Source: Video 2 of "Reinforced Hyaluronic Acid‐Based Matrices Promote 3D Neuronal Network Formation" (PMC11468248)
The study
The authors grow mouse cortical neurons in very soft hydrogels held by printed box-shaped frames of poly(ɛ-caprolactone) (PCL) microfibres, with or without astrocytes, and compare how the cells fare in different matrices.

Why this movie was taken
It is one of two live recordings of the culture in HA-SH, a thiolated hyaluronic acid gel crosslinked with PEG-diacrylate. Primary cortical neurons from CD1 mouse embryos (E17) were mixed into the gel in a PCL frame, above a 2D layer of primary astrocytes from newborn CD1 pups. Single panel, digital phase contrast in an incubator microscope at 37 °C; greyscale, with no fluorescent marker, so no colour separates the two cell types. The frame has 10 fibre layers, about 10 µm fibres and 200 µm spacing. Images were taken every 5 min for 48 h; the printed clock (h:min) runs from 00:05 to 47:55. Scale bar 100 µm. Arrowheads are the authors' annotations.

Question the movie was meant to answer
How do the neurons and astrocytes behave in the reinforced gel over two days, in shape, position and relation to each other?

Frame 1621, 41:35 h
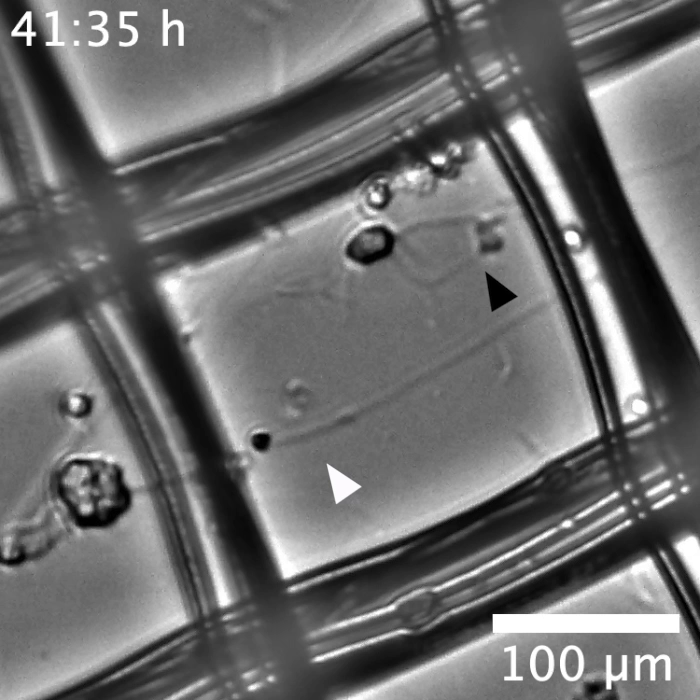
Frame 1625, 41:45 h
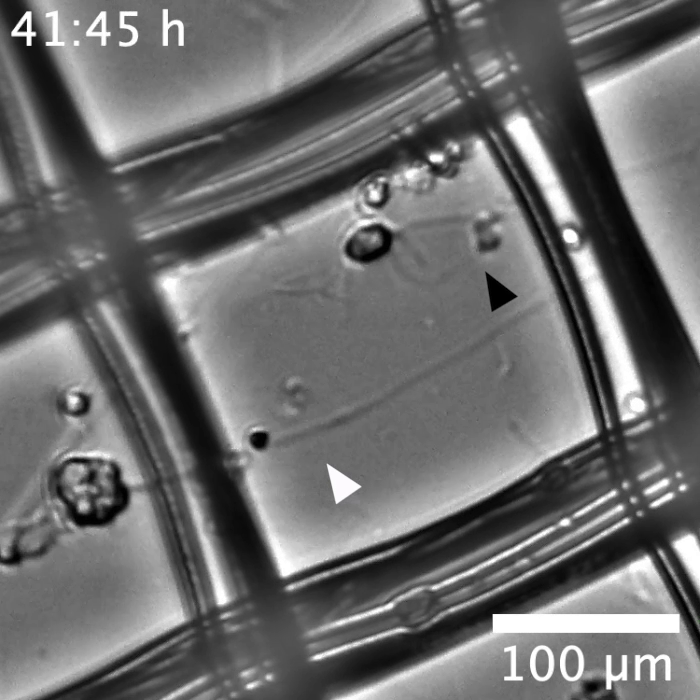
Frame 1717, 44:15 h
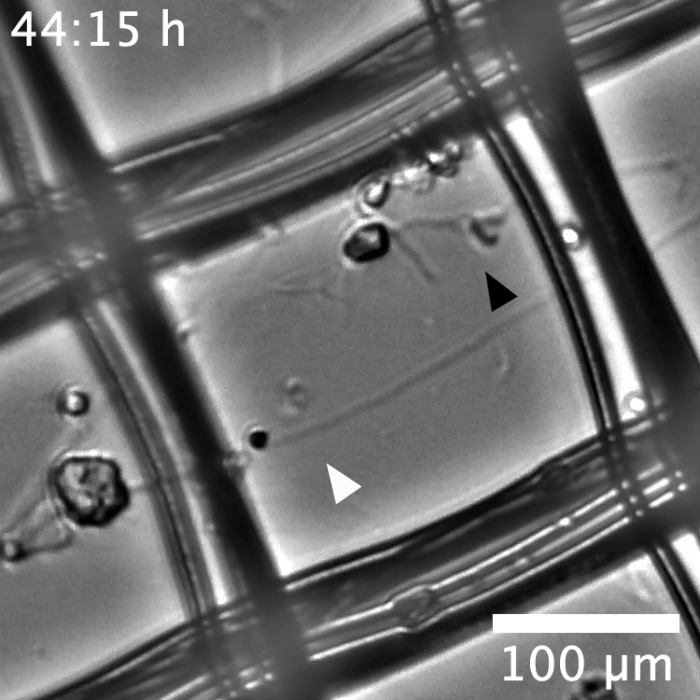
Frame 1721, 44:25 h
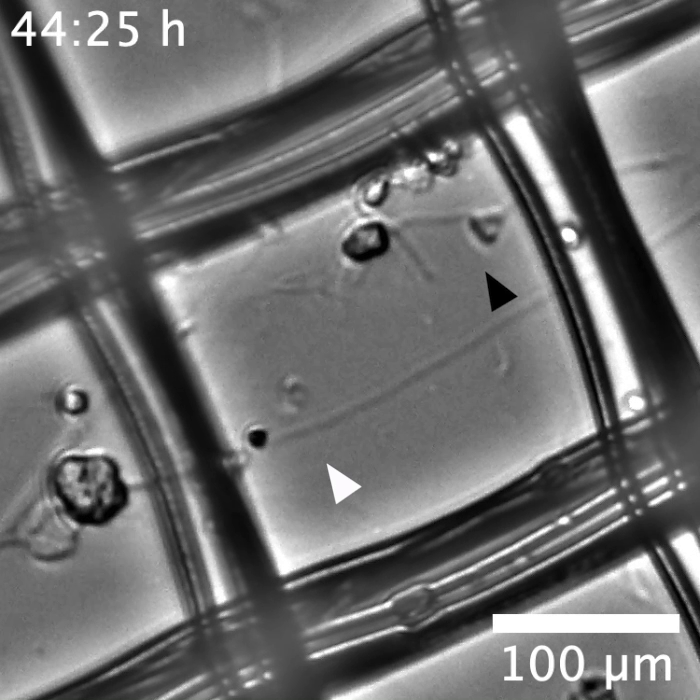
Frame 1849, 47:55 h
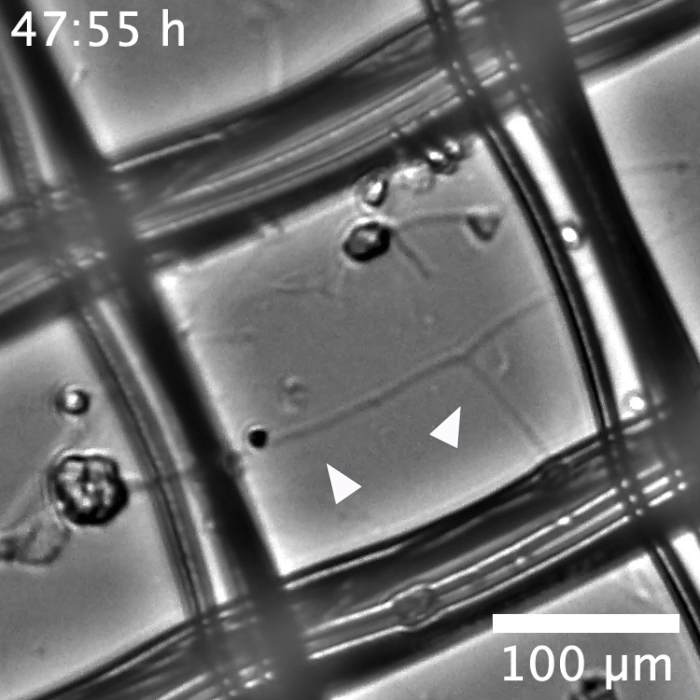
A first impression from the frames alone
The long neurite bends toward a newly arrived process within one imaging interval. The notes record a straight shaft at 47:10 and a kink of about 6 µm toward the newcomer at 47:15, kept to 47:55. The last frame shows a Y-shaped junction, absent at 46:35. Established: adhesion and tension shape axon junctions and zippering (PMC5478281, cited in the notes). Inference: the processes adhered and at least one is under tension. In a soft gel, the small bend means neurite tension can displace a shaft through or with the matrix, which makes it a possible natural force probe. A synapse is not shown, and the movie ends soon afterwards.

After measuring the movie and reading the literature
An arriving nerve process plucks a neighbour sideways
In the one contact of this kind seen, a long neurite crossing the gel was drawn about 4 µm sideways towards a newly arrived thin process within one five-minute image and stayed bent in a Y for the remaining 40 minutes; what pulled it was not tested.

What was not tested comes first. There is no depth information, no adhesion marker, no cut and no beads, and the movie holds one such event. Cause and mechanism are therefore inferred.

Late in this two-day recording a long neurite already spans one window of the fibre frame. A thin process grows out from under the lower fibre; it had tried once before and withdrawn. At 47:10 its faint tip is still several micrometres short of the long neurite, which is straight. In the next image, at 47:15, the two are joined in a Y and the long neurite is bent towards the newcomer.

The bend is real. After drift correction the shaft has moved 3.75 µm sideways, peaks at 4.4 µm, dips to 2.4 µm and is 3.2 µm at the end. It is present in 7 of 7 sampled frames after contact and in none of the 12 sampled just before. No comparable persistent bend occurs in 140 sampled frames over the preceding 15 hours. The old line is left empty, so the shaft itself moved. The first reader's 6 µm is too high.

The simplest account is that the two stuck together and a pull drew the shaft aside. Processes merely crossing at different depths would not bend. Which side sent out the first thread, and whether the newcomer is a neuron, cannot be told.

The suggested force probe does not hold up. The bend dies away within about 10-20 µm and its legs are curved, so the shaft is held sideways along its length and is not a free string. The tension ratio read from the angles then depends on how much of each leg is used, from 0.25 to 0.83. Marks 21-28 µm away do not move, to about 0.1 µm, in a test that recovers an artificial 0.32 µm shift; yet their depth is unknown, and nearer gel carries no marks. Since HA-SH alone relaxes its stress in about five minutes, stiffness cannot settle the matter either. Whether the shaft moved through the gel or with it stays open.

The source paper's HA-SH figures, supplement and text passages show no such bend; an arrowhead marks the newcomer only as growth. Y junctions set by adhesion and tension, and protrusions that pull on neighbouring axons, are described in PMC5478281. Video 1 gives no repeat (0 of 1). What remains is one clear live example of a known kind of event in a new setting, a hyaluronic acid gel.

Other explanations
1. Side protrusion from the shaft caught the newcomer and pulled: about 10%. For: such protrusions are described in PMC5478281; the gap was several µm. Against: none visible at 1817-1821, though thin ones would be below resolution.

2. True shaft-shaft zippering: about 8%. For: Y vertices are known. Against: vertex moves only about 2.7 µm along the shaft in 40 min, no lengthening bundle, arrival is by a tip.

3. Local gel flow or contraction carrying both processes: about 4%. Against: marks 21-28 µm away still; nearer gel and depth untested.

4. Spontaneous bend coinciding with arrival, perhaps linked to travelling swellings on this shaft (1833-1845): about 2%. Against: 0 of 140 earlier sampled frames.

5. Drift, focus, splice, or optical overlap: about 1%.

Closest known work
PMC5478281 (opened, passages): mouse olfactory axons on a planar substrate form Y vertices set by tension against adhesion; vertices move at about 1 µm/min to equilibrium; side protrusions can attach to nearby axons and pull on them; three-segment force balance credited there to Bray 1979. Same: contact, Y vertex, tension and adhesion. What is left as new: a single live example in cortical culture in a hyaluronic acid gel, where a tip arrives and the contacted shaft is displaced about 4 µm within one 5-min interval.
PMC6275320 (opened, passages): review; net axonal contractile force about 0.6 nN.
PMC4699001 and PMC4624864 (not opened, listings only): short zippering report; growth cone traction.
Ten keyword searches found no open paper with the same event in a 3D hyaluronic acid gel; that is not exhaustive.

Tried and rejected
Drift, splice and repeat checks negative. First sag measure failed near the bright fibre edge and arrowhead; replaced. Unmoved shaft plus web: rejected, old line empties. Free string with distant anchors: rejected, legs curved. Simple angle force balance: not robust to window. Elastic estimate of tens of nN for gel dragging: withdrawn, gel relaxes stress in minutes. Gel motion with natural marks: none found, injected shift recovered, but depth unknown. Mark distance corrected from about 16 to about 21 µm. Automatic newcomer tip distance locked on to the hook in some frames. Video 1 corner: not counted as a repeat.

